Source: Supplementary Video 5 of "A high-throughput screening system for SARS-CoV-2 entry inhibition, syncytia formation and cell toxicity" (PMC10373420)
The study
The authors build a human reporter cell line for imaging infection by a replication-competent vesicular stomatitis virus that carries the SARS-CoV-2 Spike protein and an eGFP reporter, and use it to test natural products for effects on viral entry, cell fusion (syncytia) and toxicity.

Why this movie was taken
It is one of a set comparing uninfected cells, infected control cells and infections with each of six compounds; this one is streptonigrin, used at 0.38 µM according to the text. Virus was pre-incubated with compound for 1 h, put on SiHa cells for 1 h, then replaced with fresh medium. Four panels: top left ACE2-Cerulean (blue, membrane); top right eGFP (green, reporter of infection); bottom left H2B-mCherry (red, nuclei; used to judge nuclear condensation); bottom right overlay. Confocal, 20X objective with 2X zoom, one frame per hour. Imaging is stated to start 4 h post-infection and run to 24 h; the printed clock counts from the start of imaging, about 0 to 21 h. Scale bar 50 µm.

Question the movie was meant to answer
With streptonigrin present during infection, do the cells become infected, do they fuse, and if so when?

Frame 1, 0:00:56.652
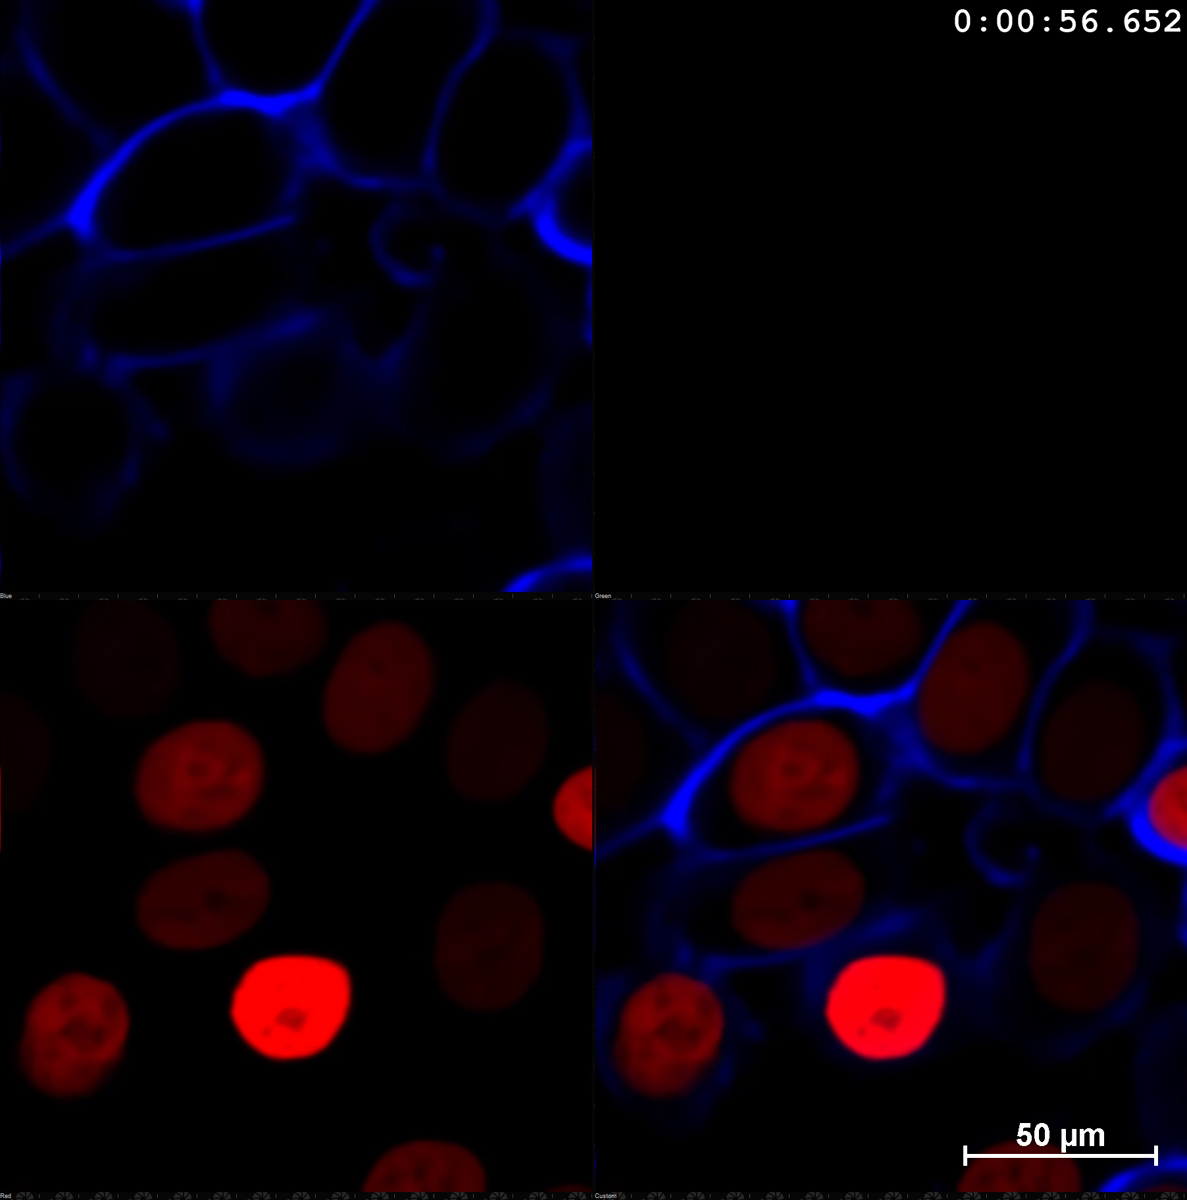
These are SiHa cells, an epithelial line from a human cervical carcinoma, engineered so that one cell reports both ends of the infection. ACE2-Cerulean marks the plasma membrane and is the receptor that Spike binds; H2B-mCherry sits in chromatin and shows nuclear number and condensation. After Spike-driven entry, the VSV polymerase transcribes the viral genome, producing eGFP and new Spike. Spike reaching the cell surface can then engage ACE2 on a neighbour and fuse the two cells into a syncytium. Streptonigrin met the virus before and probably during the one-hour exposure, so the test is whether it blocks entry, or only delays or alters what follows.

About 4 h after infection, the cells look separate and interphase. ACE2 outlines mostly enclose single nuclei, although receptor level varies and the weakly labelled cells have borders too faint to judge fully. The nuclei are smooth and oval, with dark nucleolar gaps in several. The one intensely labelled nucleus is close to normal size and keeps a nucleolar gap, so it probably expresses more H2B-mCherry rather than being condensed. No eGFP is detectable, which means reporter has not accumulated visibly; virus may already be inside, since transcription, translation and fluorophore maturation take hours.

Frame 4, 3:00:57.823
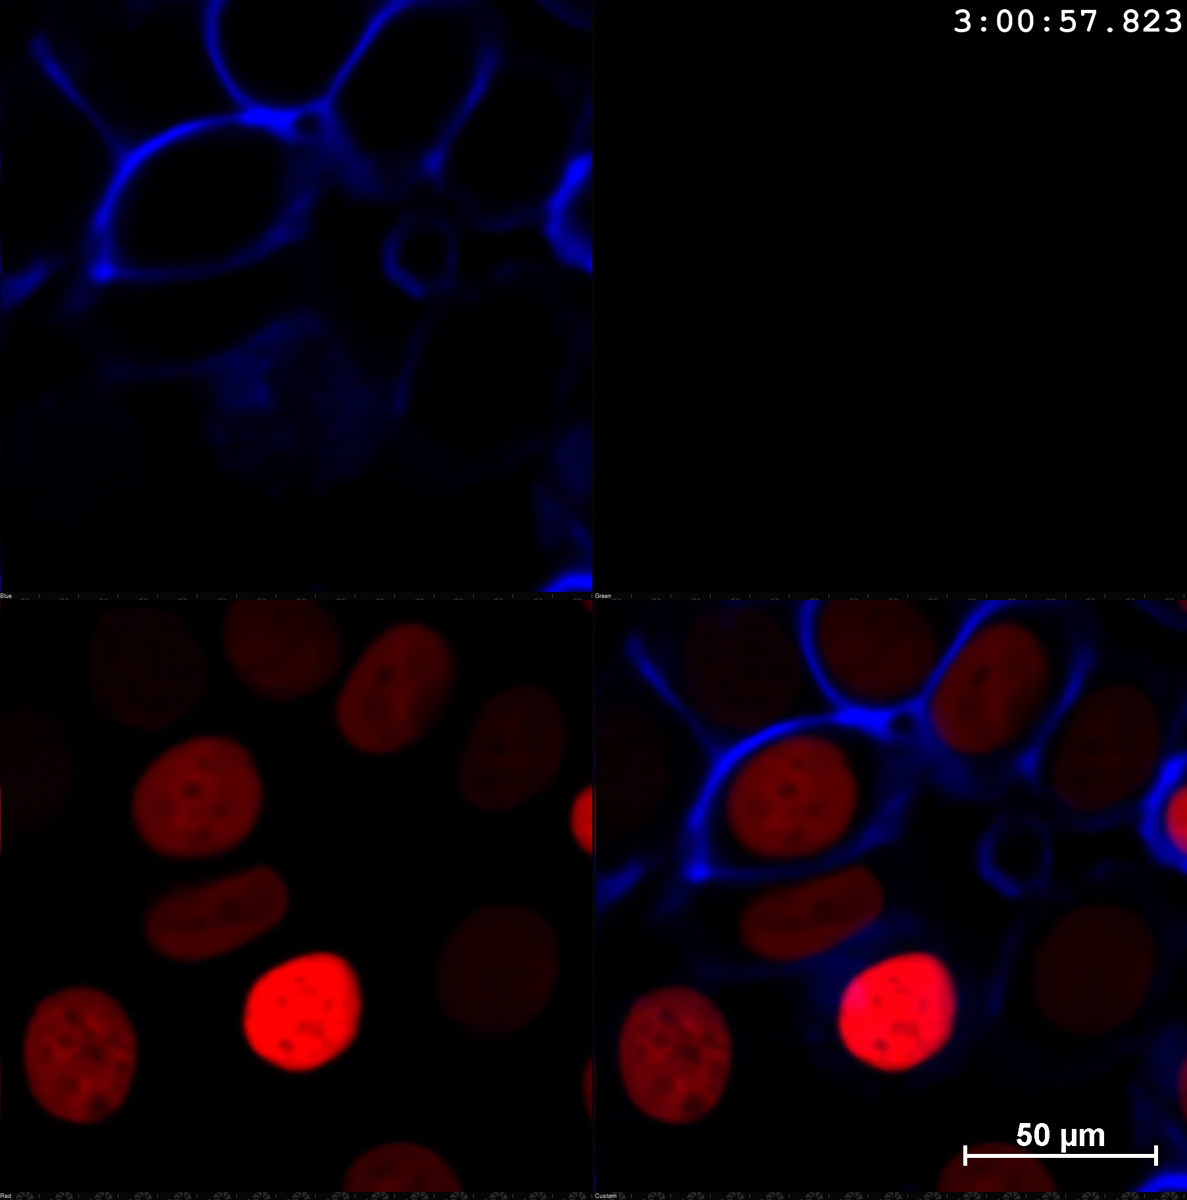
The cells are still separate, and no viral reporter can yet be counted with confidence. A trace of eGFP lies over the cell with the intense H2B-mCherry nucleus from about 1 h on the clock, but it is at the very bottom of the recording's range. Its outline is also identical at 1, 2 and 3 h while the cell's ACE2 pattern changes, so it may be carried across frames by the video compression. It is not mCherry bleed-through, because that nucleus was already just as bright at the start without it. The virus could be inside and transcribing below detection; the movie does not yet show it.

The same cell's ACE2 has changed from a rim to a diffuse, patchy sheet, and the lower-left neighbour has lost most of its outline. These cells may be spreading, so that the optical section grazes their membranes; receptor internalisation or a focus shift could look similar.

The cells have not visibly fused. Their nuclei remain separate and uncondensed, and although the nucleus beside that cell narrowed in the last hour, it is probably being squeezed or tilted rather than dying.

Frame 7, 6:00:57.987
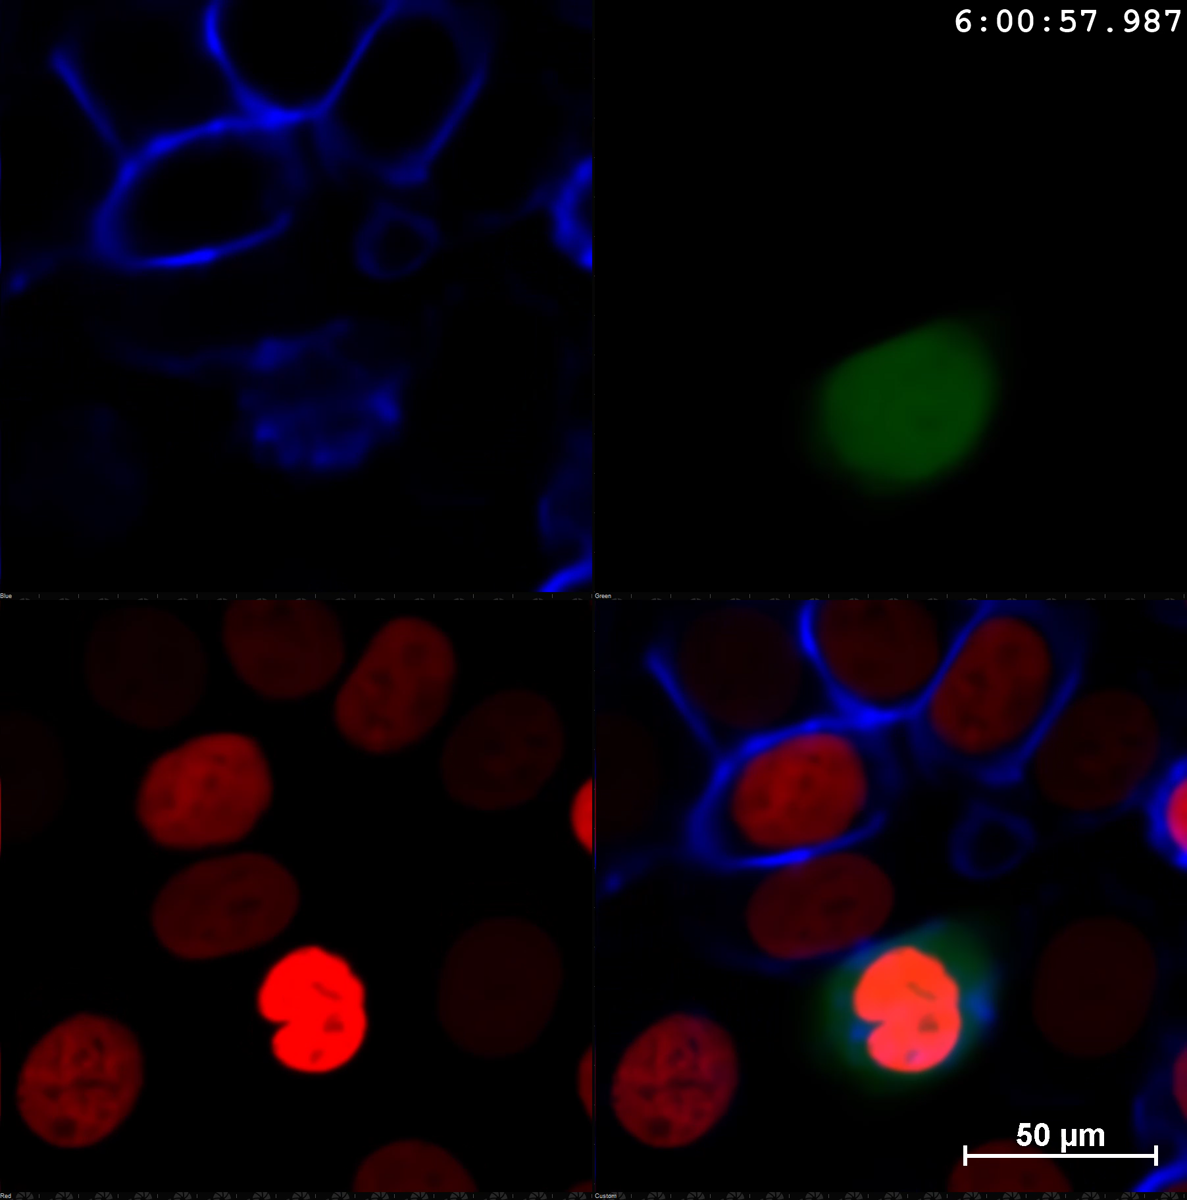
The virus has now clearly entered and is expressing genes in the cell with the intense H2B-mCherry nucleus: its eGFP is weak but distinct at 4 h, then climbs steeply, roughly sevenfold by 6 h, and fills both cytoplasm and nucleus. Streptonigrin therefore did not block every entry. The low number of infected cells could mean partial inhibition or simply few infectious particles.

This cell's nucleus is deforming, with a notch at 5 h deepening into a cleft by 6 h. Its nucleolar gaps persist, so it is not clearly condensed. VSV matrix protein is known to disorganise the host cytoskeleton and block nuclear export of RNA (PMC4474437), a plausible cause. ACE2 formed a ring again at 4 h, so the earlier sheet was not lasting receptor loss; by 6 h it is clumped, some at the cleft, perhaps reflecting membrane ruffling or internal retention by new Spike.

Neighbours remain eGFP-negative, so there is no sign of cytoplasmic mixing or fusion. The narrowed nucleus beside it is oval again, supporting reversible squeezing or tilt.

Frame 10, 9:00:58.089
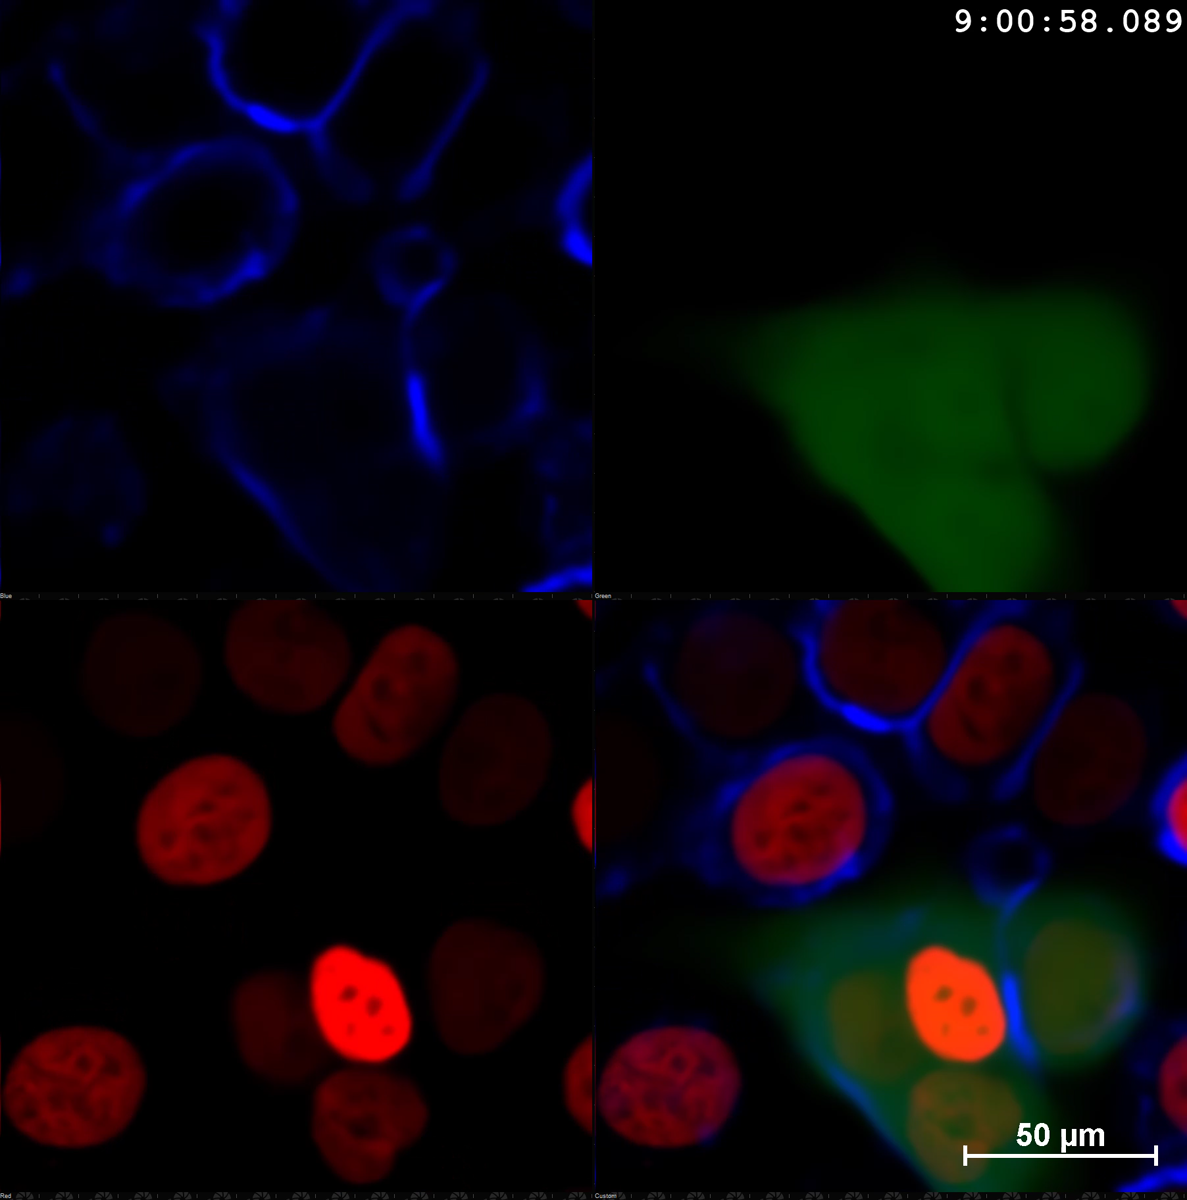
The infected cell has begun fusing with its neighbours. Its eGFP brightens through 7 h; by 8 h the adjacent cell, previously negative, is filled to a similar level, nucleus included. By 9 h the lower and right-hand neighbours are positive too. Their abrupt filling while the donor dims fits eGFP passing through fusion pores better than new infections, since the first cell took hours to brighten. The total eGFP in the optical section still doubles from 7 to 9 h, so sharing is probably accompanied by continued viral synthesis. New Spike at the surface probably engaged neighbouring ACE2, so streptonigrin did not prevent fusion, which appears here about 11 to 13 h post-infection.

Three nuclei now share cytoplasm without clear ACE2 borders between them and have gathered together, probably through cytoskeletal pulling. The right-hand cell matches their eGFP but keeps a partition, where ACE2, faint at 8 h, has become intense. Elsewhere Spike concentrates ACE2 into synapse-like contacts where fusion pores form (PMC10507024), and this may be one.

The donor nucleus is smooth again with nucleolar gaps, so its cleft was reversible rather than progressive damage. The strongly ACE2-positive cell above remains eGFP-negative, so receptor abundance alone does not decide who fuses first.

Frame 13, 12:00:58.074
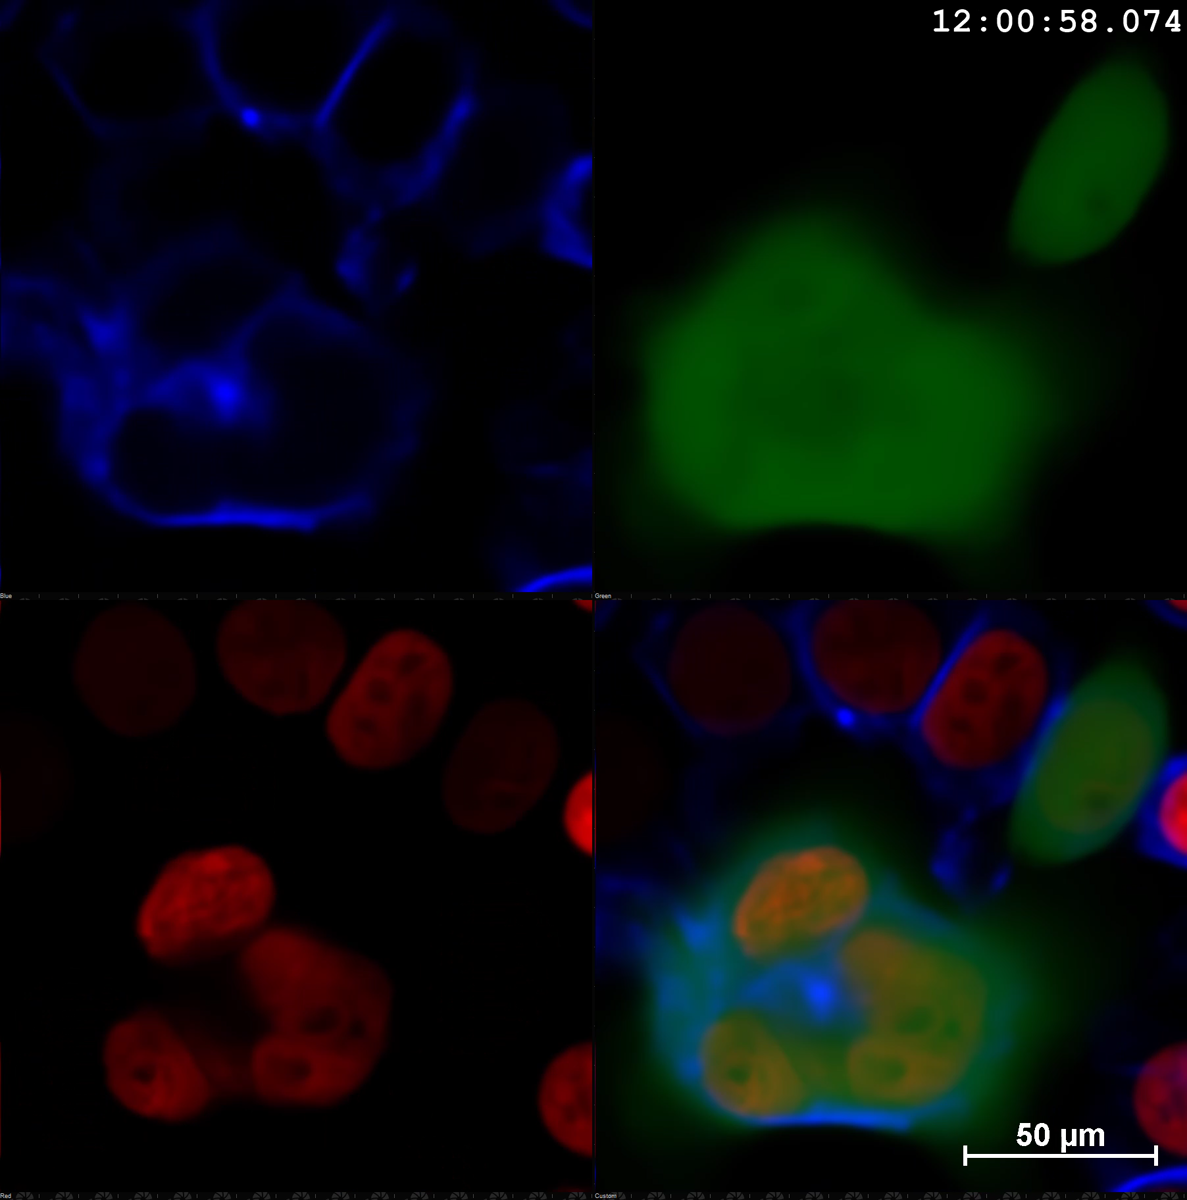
The syncytium is now growing by recruiting more neighbours. By 10 h the right-hand partition has gone and the mass brightens by about a third, so the shared cytoplasm is probably still making eGFP. Between 10 and 11 h the ACE2-rich cell above and the lower-left cell abruptly fill with eGFP while still looking like separate cells; by 12 h both belong to one mass. Cytoplasm thus seems to mix through small pores before the membranes between cells come apart. A third cell, at upper right, turns positive at 11 h and nearly matches the mass by 12 h while looking separate. It brightened faster than the first infected cell, which favours transfer through a connection outside this plane, though new infection remains possible.

The nuclei have gathered around an ACE2 cluster that appears at 10 h and grows, probably internalised or Golgi membrane near a shared microtubule-organising centre. The mass has pulled back from below, leaving a taut ACE2-rich edge.

The donor's intense H2B-mCherry is lost from view by 10 h, while other nuclei in the mass look brighter. Displacement from the focal plane, with some glow from it, or histone sharing are possible; the nuclei crowd and wrinkle without clear condensation.

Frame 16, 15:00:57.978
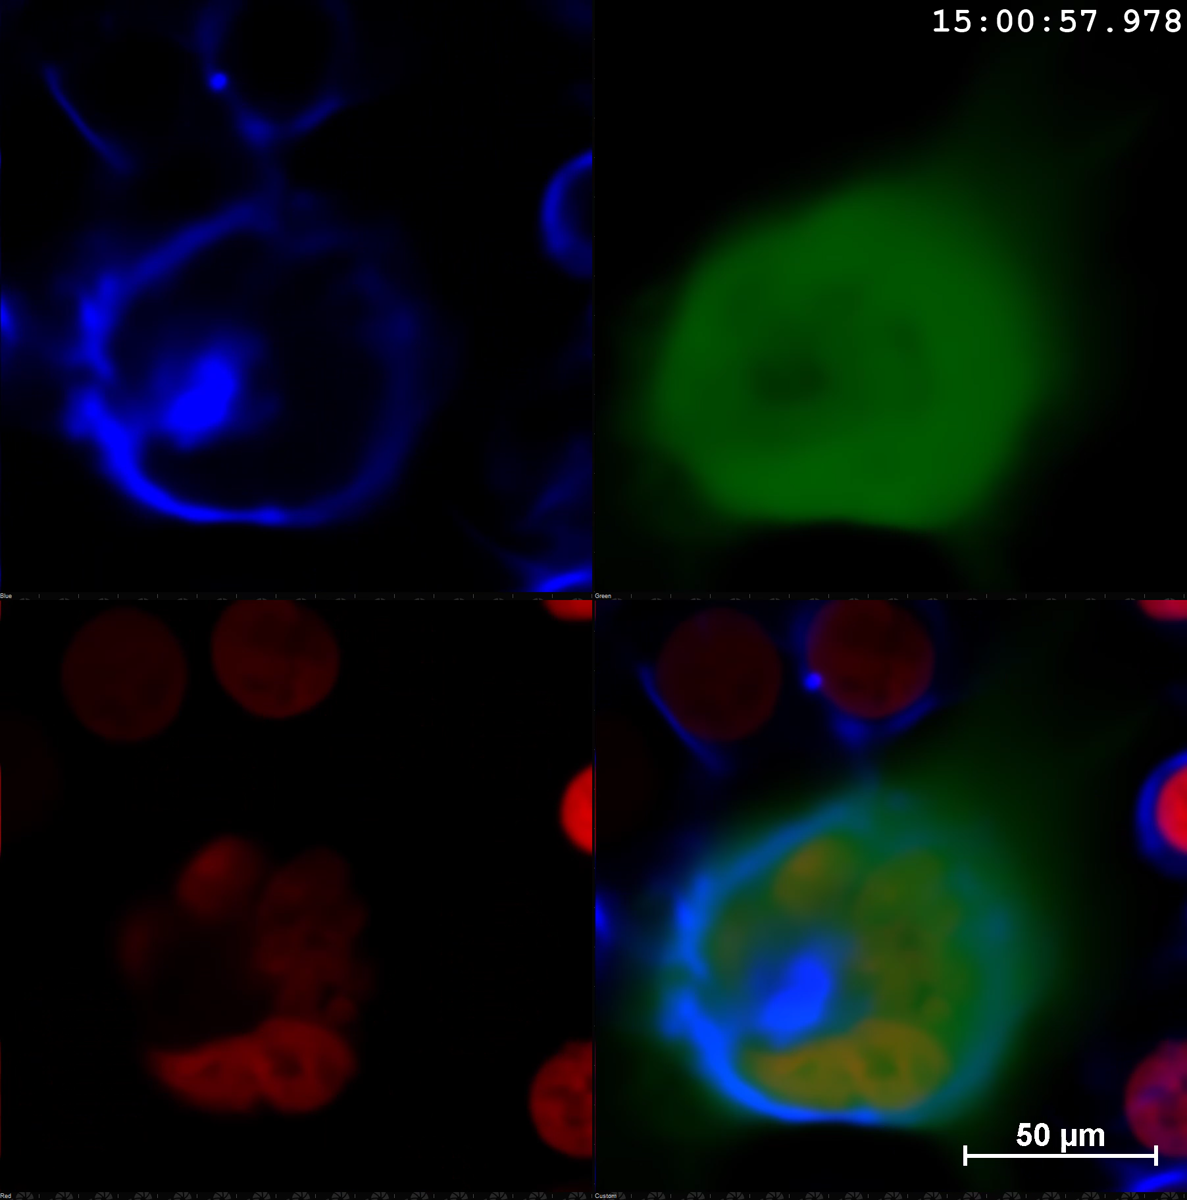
The syncytium absorbs two more cells and then rounds up. The ACE2-outlined cell above fills with eGFP within the hour to 13 h while its outline persists, again suggesting that pores open before the cells merge. By 14 h it and the upper-right cell, whose eGFP had levelled near the mass's, have lost their separate bodies, and extra nuclei appear at the mass's upper side. Pulling in these lobes shrinks the mass's footprint by about a seventh between 13 and 14 h and makes it compact. Faint eGFP left behind is probably thin, retracting cytoplasm.

The ACE2 cluster enlarges and brightens, especially between 13 and 15 h, with nuclei arranged around it. Its weaker eGFP suggests packed membranes excluding cytosol, perhaps pooled Golgi or endosomes holding Spike-ACE2 complexes. Rounding probably also makes the ACE2 rim steeper and brighter.

At 13 h a small, intense H2B-mCherry body appears inside the mass and is gone an hour later. This is probably the donor's bright nucleus crossing the optical section, which favours displacement over histone sharing for its earlier loss. Other nuclei overlap, dim or blur as the mass thickens; none is clearly condensed. The two remaining upper neighbours stay eGFP-negative, even where one appears to touch the mass, so contact does not bring immediate fusion.

